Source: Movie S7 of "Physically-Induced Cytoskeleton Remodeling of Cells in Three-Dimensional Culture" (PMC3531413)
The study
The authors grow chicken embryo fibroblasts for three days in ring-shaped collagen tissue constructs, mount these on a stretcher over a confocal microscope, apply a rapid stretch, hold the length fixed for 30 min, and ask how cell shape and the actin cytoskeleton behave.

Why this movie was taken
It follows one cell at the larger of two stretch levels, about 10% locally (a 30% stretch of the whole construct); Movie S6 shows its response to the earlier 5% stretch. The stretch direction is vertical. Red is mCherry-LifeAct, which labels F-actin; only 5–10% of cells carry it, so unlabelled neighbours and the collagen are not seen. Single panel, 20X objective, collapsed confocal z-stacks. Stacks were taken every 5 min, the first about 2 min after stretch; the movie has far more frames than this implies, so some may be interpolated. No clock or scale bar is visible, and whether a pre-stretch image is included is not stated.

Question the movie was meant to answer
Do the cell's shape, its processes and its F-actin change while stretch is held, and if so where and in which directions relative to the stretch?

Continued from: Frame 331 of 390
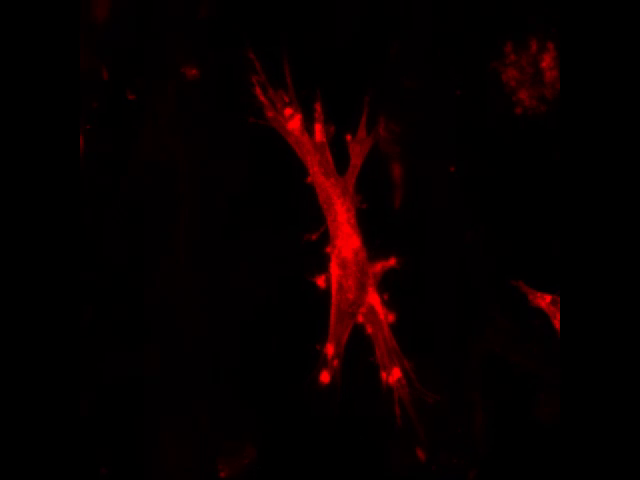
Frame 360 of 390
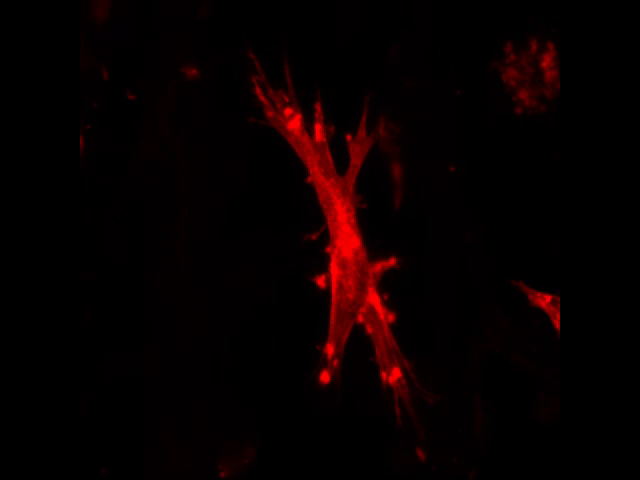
The fibroblast shows no resolvable change in shape or F-actin over this interval. The kinked sideways rod with its bright foot, the compact wedge opposite, the lengthwise bar in the short middle upper process and the end patches of both lower processes all match the previous frame, as do the neighbouring cells. Because this cell has remodelled small protrusions between every pair of distinct stacks, this is almost certainly the twelfth stack held on screen, not a late settling of the cytoskeleton.

The rebuilding of the rod's foot therefore still rests on one snapshot, in which every labelled cell was somewhat brighter, although the rod itself is supported by three. The cell's state stands as last described: lengthwise, probably still anchored at both ends, with an intact actin network and selective turnover at its margins along both axes.

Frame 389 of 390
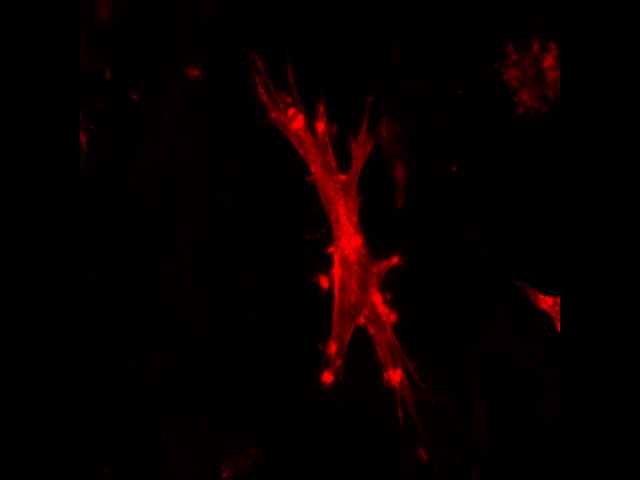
The fibroblast ends the movie slimmer than it began, while it still rebuilds F-actin at its margins. Across the hold its length stays nearly constant (about 2% less), but its overall width falls by about 23%, from an aspect ratio near 3.3 to 4.1, and the waist below the upper fork narrows by about a fifth. Matrix marks keep their spacing along the stretch axis to about 2% and close by up to 6% across it, so some narrowing may be passive, but the cell narrows more than its surroundings.

In this thirteenth distinct state, LifeAct brightens as a short band across the crotch of the upper fork, where the two arms' tension probably meets. The lengthwise streak leading into the longer lower process stays prominent; the lower body's interior dims only as much as the neighbouring cell, so it shows no new bundling.

The sideways rod persists for a fourth stack, but its foot dims again. The opposite wedge rounds up, the thin protrusion above it nearly fades, a stub near mid-body brightens, and the knob inside the upper fork is lost. The middle upper process's actin bar condenses into a spot.

The lower anchorages probably held, and turnover continued along both axes without collapse. One cell cannot show that stretch caused this.

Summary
This fibroblast carries load through lengthwise F-actin bundles and cortex running into forked processes, which presumably grip collagen at their ends; LifeAct reports actin being assembled and removed along them. The movie begins after the stretch: matrix marks lie 11–22% farther apart along the stretch axis than at the end of the same cell's 5% hold (Movie S6). While stretch is held, the cell slims from an aspect ratio near 3.3 to 4.1. Its length changes by about 2%, its overall width falls about 23%, and its waist narrows by about a fifth. Matrix marks close by only up to 6% across the axis. The upper fork narrows by about a fifth: the far end of one arm dims sharply by frame 31, its outer twig loses its tip at 121 and is gone by 211, and the opposite arm's sideways spike loses its basal patch at 271 and nearly disappears by 389. Turnover of small actin structures continues throughout, with no actin collapse.

Steps every 30 frames give 13 stacks: about 2–62 min at 5-min spacing, or roughly 2.5-min spacing if all fall within the hold. Movie S6 has the seven stacks expected of a 5-min series. Clock times here are therefore unreliable.

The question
Yes, for this cell. Its shape becomes more spindle-like, by narrowing and by losing oblique upper branches, not by visible elongation; no process clearly lengthens along stretch. F-actin changes mainly at process ends, flanks and lower-body edges. A transverse bar breaks down by frame 61 and its last spot dims by 91, but that site brightens again at 121. The streak into the longer lower process strengthens steadily from 121 to the end, while the opposite edge line stays about constant relative to the interior. Mid-body actin shifts gradually toward the lower body (91–301). Sideways structures are not simply lost: one persists throughout and new spikes form (181, 241), so the bias toward the stretch axis is incomplete.

The unstretched cell in Movie S2 also turns over processes and actin patches in all directions, so turnover alone is not a stretch response; it shows no comparable narrowing. On collagen gels, cells of another type aligned parallel to a steadily increasing stretch [PMC3933569], which fits. With one cell, a previous 5% stretch and uncertain timing, the movie cannot show that stretch caused the narrowing.

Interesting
1. Slimming exceeds the gel's own sideways closing. The cell may be pulling in its flanks actively, with side protrusions giving up actin as the lengthwise streak gains it. The narrowing is well supported; the transfer is a guess. Compare many stretched and unstretched cells with a membrane marker, and photoactivate actin in a side knob to see where it goes.

2. One sideways protrusion stays at its site through all 13 stacks, changing from a chain of knobs into a straight rod (271–389), and stands where Movie S6 ended with a webbed process. Its tip hardly moves relative to the cell while its foot dims and brightens, so it may hold a transverse collagen fibre. Persistence is clear; attachment is a guess. Image collagen by reflectance with labelled paxillin, then cut the rod with a laser and look for recoil.

3. The upper fork loses outer branches while inner ones remain, and an actin band appears at its crotch (389). Load may shift to better-aligned branches, with the band resisting splitting of the fork. The narrowing is clear; the band rests on one stack. Label myosin and paxillin, image faster, and add blebbistatin.

